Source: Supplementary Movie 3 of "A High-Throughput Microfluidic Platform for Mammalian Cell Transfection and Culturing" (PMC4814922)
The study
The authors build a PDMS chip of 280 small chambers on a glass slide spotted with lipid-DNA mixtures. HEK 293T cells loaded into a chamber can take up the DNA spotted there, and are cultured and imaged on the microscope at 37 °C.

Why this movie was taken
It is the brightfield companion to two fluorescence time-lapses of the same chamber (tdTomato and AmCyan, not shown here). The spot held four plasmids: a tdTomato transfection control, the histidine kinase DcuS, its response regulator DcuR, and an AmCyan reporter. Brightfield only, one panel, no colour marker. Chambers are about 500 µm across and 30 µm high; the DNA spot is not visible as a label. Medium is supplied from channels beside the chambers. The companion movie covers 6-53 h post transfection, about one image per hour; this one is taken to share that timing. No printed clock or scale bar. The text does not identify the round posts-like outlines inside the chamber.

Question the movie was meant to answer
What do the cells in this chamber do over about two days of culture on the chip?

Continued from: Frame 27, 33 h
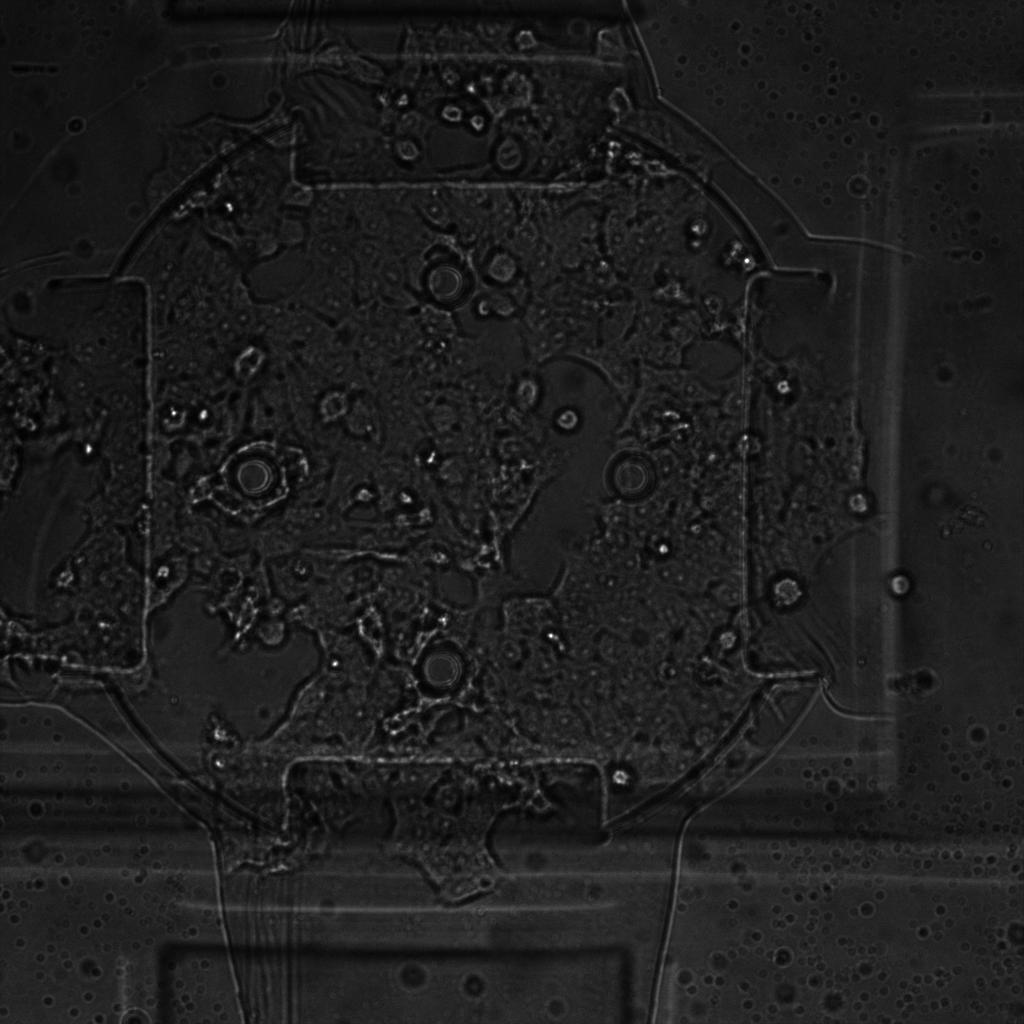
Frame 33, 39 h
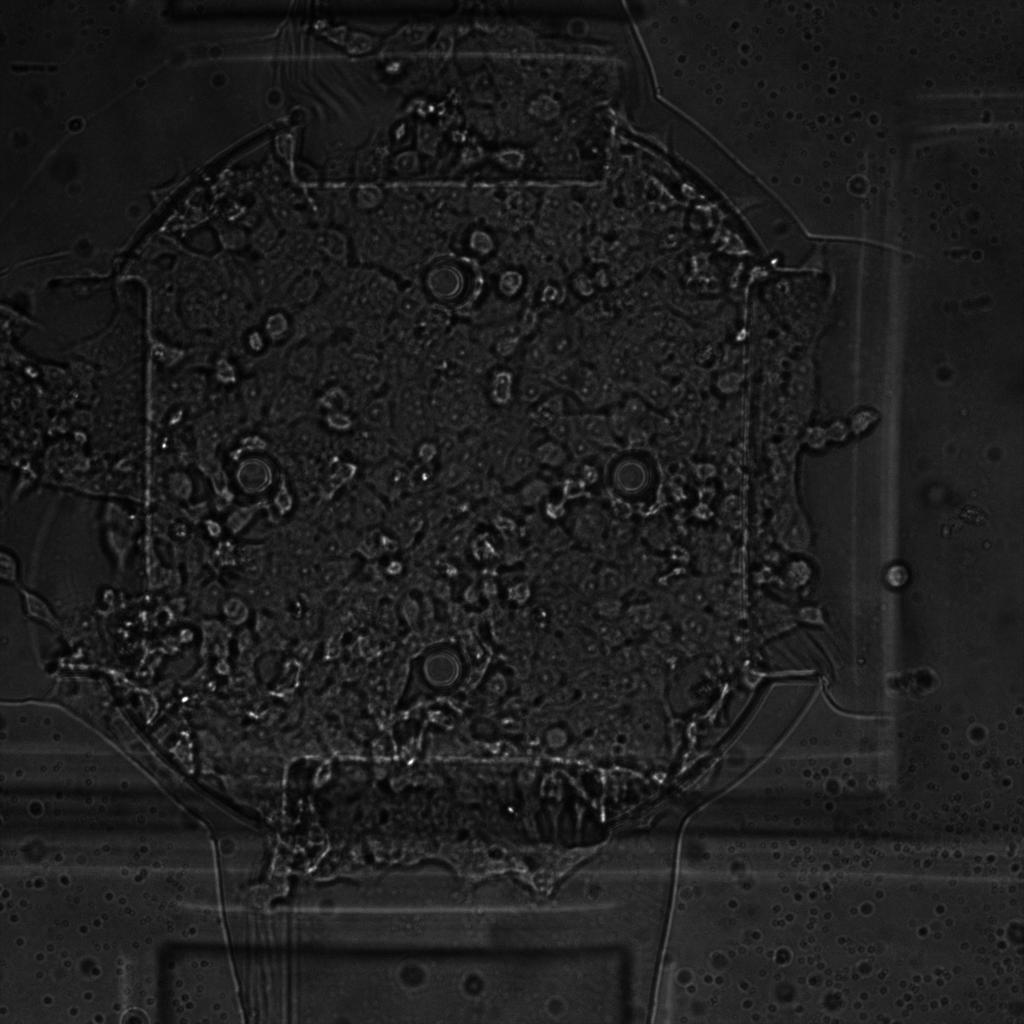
The HEK 293T population has reached near-confluence inside the chamber, so its neighbours now stabilise each cell more than bare glass invites migration. The central gap closed mostly between 33 and 35 h and the lower-left patch by 37 h, leaving a continuous layer with closely packed nuclei. The ridge between the left-hand and lower posts faded as this happened, so it was probably a transient fold that relaxed rather than a lasting seam. Tension still tears holes, most often beside posts: cells drew back between the upper post and its opening at 34–36 h, and smaller holes opened beside the lower post at 35 and 38 h and the right-hand post at 37–38 h, each refilled or shrinking soon after.

Division helps fill the space. At 34 h a round cell beside the central gap held two parallel bars, as in anaphase, and was flat an hour later. A refractile body near it, compact since at least 26 h, appeared as two small pieces at 37 h and one knobbly body again at 38 h, so that pair looks like a dying cell or clump rather than daughters.

At the openings, cohesion competes with weak adhesion. The right-hand sheet reached outward as a taut point near 36–37 h, then drew back, leaving a chain of rounded cells. The lower sheet widened across its opening, while the left-hand opening keeps bare glass spanned by a thin cord of cells.

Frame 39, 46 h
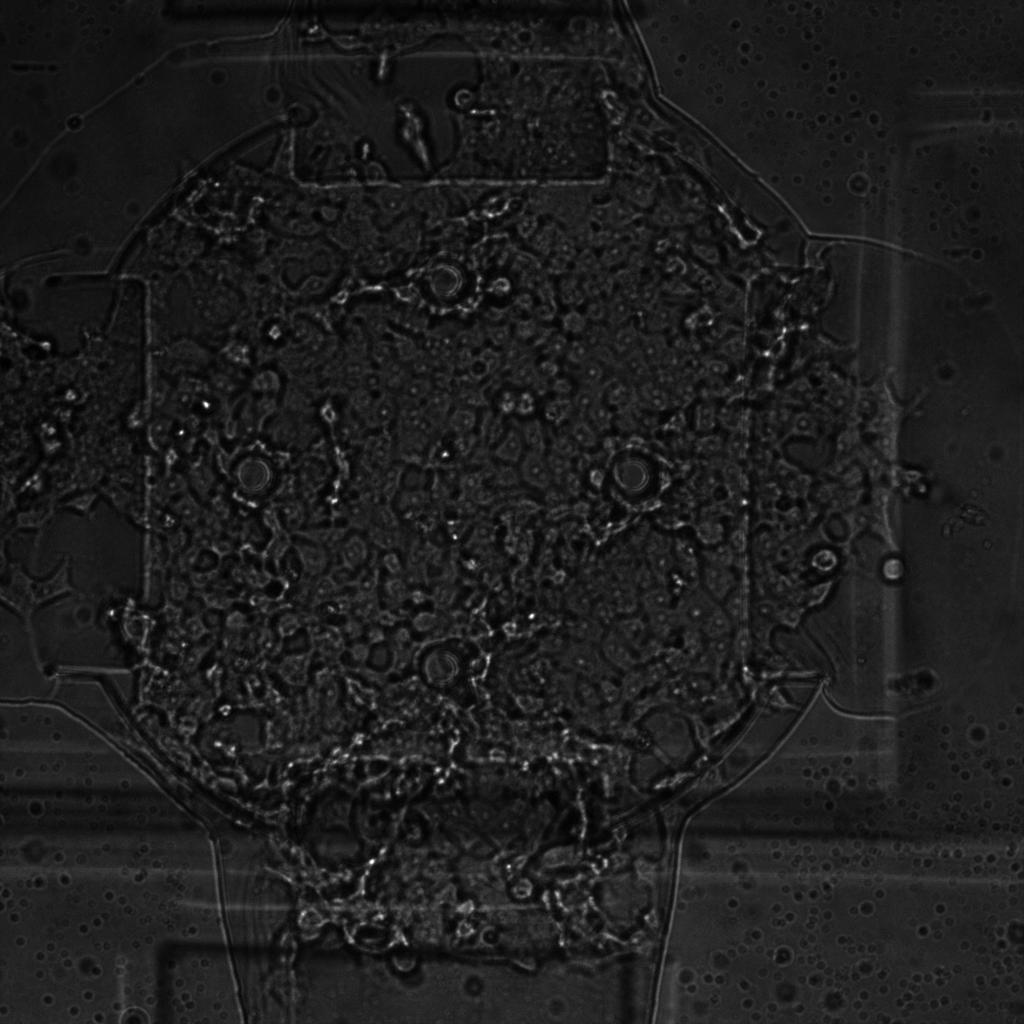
The near-confluent HEK 293T layer is now growing outward through the chamber's openings, so crowding inside probably pushes while free glass lets edge cells crawl. The lower sheet sent out lobes at 42 h, then filled in behind them as a broad front by 43–44 h. At the right, spindle-shaped cells led from 43 h and a sheet followed; the hole within it at 44–45 h has shrunk. Both fronts gained roughly 60 µm in about six and a half hours, 9–10 µm/h, plausible for collective migration. Since the chamber stayed covered, net growth now looks likely, though cell enlargement or inflow could contribute.

Not every pair is a division. Near the centre, a compact, knobbly body has sat among flat neighbours through the whole interval; at 46 h it looks like two touching pieces, so it is more probably a stressed or dying clump than new daughters.

Tension still limits cover: new holes have opened near the lower-left and lower-right walls, and the upper opening's sheet has pulled back, leaving a concave edge and a lone spindle cell. Cells still collar the posts, although a focus shift sharpens their borders.

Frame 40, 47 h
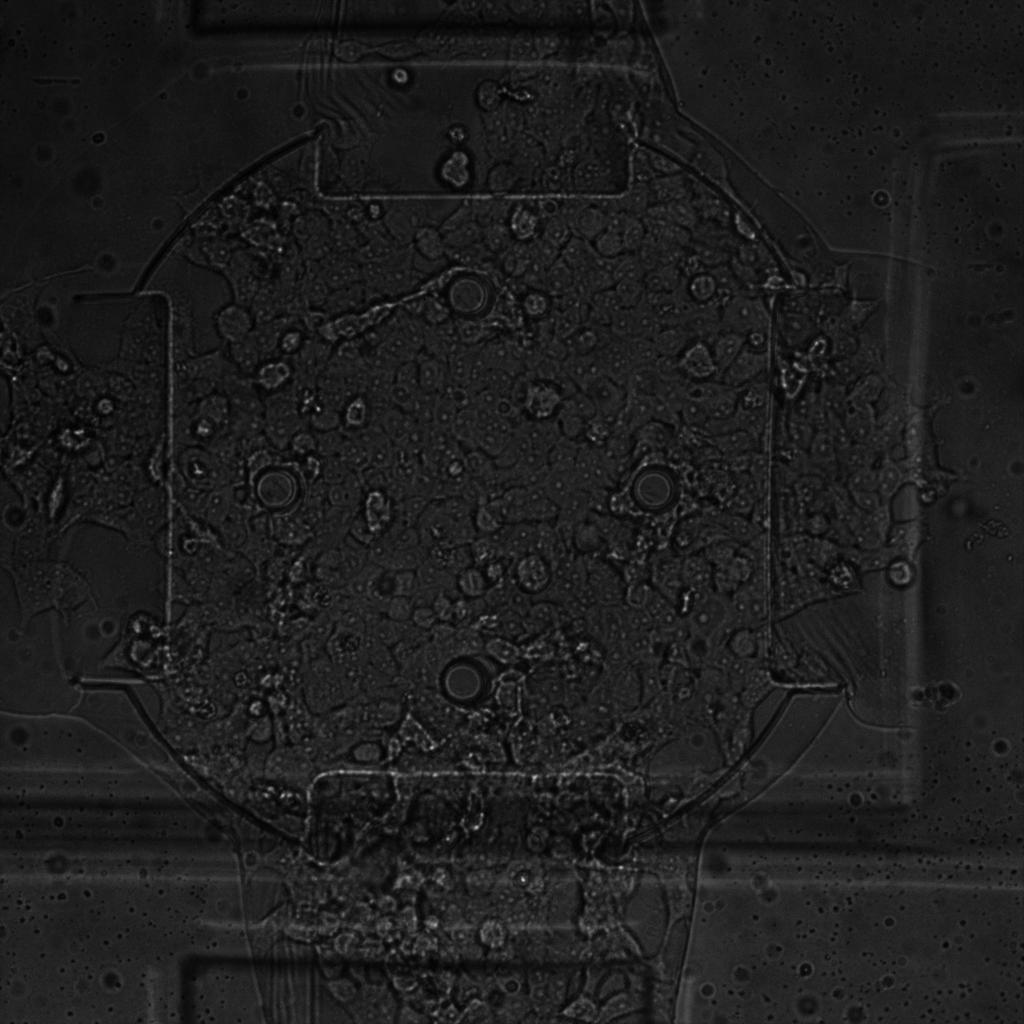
The HEK 293T layer now lies flatter and reaches farther out than an hour ago. Cells abut as broad, flat profiles with visible nuclei, many strands across the sheet are gone, and collars at the left-hand and lower posts have thinned, suggesting that piled cells spread into the layer. The lower front has advanced at least 20 µm, to the edge of the field, against about 9 µm/h before. The chip shifted and was refocused, which exaggerates the flattening, and a little extra time may have passed; but in the companion tdTomato movie labelled cells moved only about 10 µm across this step, near the top of the usual hourly range, so a long gap is unlikely.

Holes are still trading places. Those at the lower-left wall and in the right-hand sheet have closed, a smooth patch remains at the lower-right wall, and a gap along the upper-left wall has widened to a smooth-edged opening. A taut strand still runs to the upper post, and the right-hand sheet keeps a stretched lower edge. In the upper opening, the spindle cell has apparently become a compact clump.

Large rounded or knobbly cells now stand out within the layer, perhaps crowded, mitotic or dying. The two pieces near the centre again look like one knobbly body, consistent with a long-lived dying clump.

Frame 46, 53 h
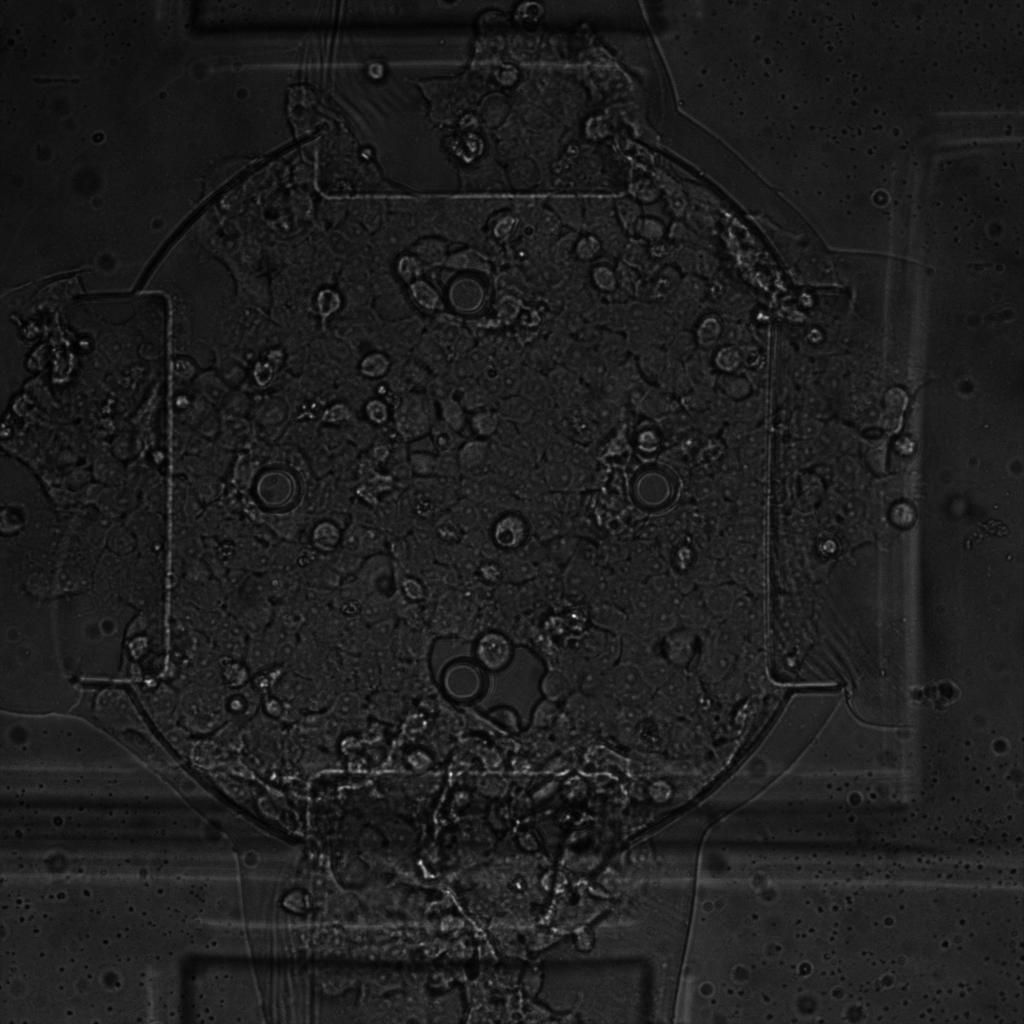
The HEK 293T layer ends the run nearly confluent but still mechanically unsettled, spreading and tearing at once. Beside the lower post it was intact at 51 h; by 52 h bare glass flanked a cell still bridging to the post, and by 53 h the gap was one scalloped hole with a round cell at its edge, probably that bridge after losing adhesion. Such speed fits actomyosin tension rupturing a weak spot rather than slow cell loss. The gap along the upper-left wall behaved differently: it stayed open and grew, reaching about twice its 47 h area.

The strand at the upper post shortened from 49 h and gathered into a collar by 51 h. Below, a smooth-edged gap opened within the outgrowth around 50 h, then partly refilled, so that front advances unevenly. Cells also piled into a ridge along the upper-right wall.

A large cell near the centre, probably the same throughout, stays round for about six hours and from 52 h contains a dark vacuole-like body, favouring stress or an engulfed neighbour over normal mitosis. It shows no tdTomato above background in the companion movie, so high reporter expression is not the likely cause. Over two days, spreading and proliferation outpaced local loss.

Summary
HEK 293T cells form a living layer by balancing actin-driven spreading on glass against actomyosin pull, which neighbours probably transmit through cadherin junctions. At 6 h they were attached but scattered, with some refractile or knobbly cells. By 14 h thin cells covered more glass between compact clumps and temporary strands. Sheets joined by 21 h, then drew back into a network that was barest at 27–29 h, when about a fifth of the chamber centre was open glass. Spreading then prevailed: sheets fused by 33 h and the chamber was nearly covered by 37–39 h. From about 42 h the layer grew out through the openings, most strongly the lower one, at roughly 9–10 µm/h to 46 h, and on past the edge of the field. Holes still opened and often closed; ones beside the lower post and along the upper-left wall remained at 53 h. Round cells with one or two chromosome-like bars at 14, 16, 20 and 34 h show that cells divide, so wider cover plus outgrowth probably reflects proliferation as well as spreading, with cell enlargement and inflow possible.

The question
Over two days the cells stay largely attached, spread, gather, retract temporarily, rebuild a near-confluent layer and grow beyond the chamber. The movie answers this clearly for layer behaviour: scattered cells at 6 h, a gapped network at 27–29 h, near-continuous cover at 39 h, and a layer reaching well through the lower opening at 53 h. It answers only partly for growth and health, because cells were not counted, hourly sampling catches few mitotic figures, and several touching pairs were long-lived refractile bodies rather than daughters. It does not show transfection, DcuS–DcuR signalling or reporter expression. The companion movies do show tdTomato in scattered cells within the first day and AmCyan in fewer. Division matters for that too: in HeLa and U2OS cells, lipid-delivered plasmid was expressed only after mitosis (PMC8776997).

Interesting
First, the retraction, deepest at 27–29 h, reversed by 33 h across much of the chamber. It could reflect a shared change in contractility or adhesion, perhaps from medium supply or temperature; the retraction is clear, its cause unknown. The chip was also moved and refocused between 26 and 27 h, though cells were already drawing back. Logging perfusion, comparing untransfected chambers, and testing myosin inhibition or a stronger adhesive coating would help.

Second, cells collar the posts, while holes repeatedly open beside them: the upper post at 34–36 h, the right-hand post at 37–38 h and the lower one at 35, 38 and 52–53 h. Posts may offer adhesion yet concentrate tension. I am moderately sure of the association, less of the mechanism. Chambers without posts, traction-force imaging and laser cuts would test it.

Third, some large cells stay round for hours; one near the centre, probably the same cell from 47 to 53 h, holds a dark body from 52 h. This one, like the large round cells at the lower right (6–20 h) and in the right-hand opening (21–33 h), showed no tdTomato above background when checked in the companion movie. That argues against high reporter expression as the cause, but not against lipid toxicity, mitotic arrest or engulfment of a neighbour (entosis, which can follow lost matrix adhesion or mitotic rounding in other epithelial cells, PMC5505699). Confidence is low. Faster imaging with chromatin, membrane and caspase reporters, plus lipid-only controls, could distinguish these.

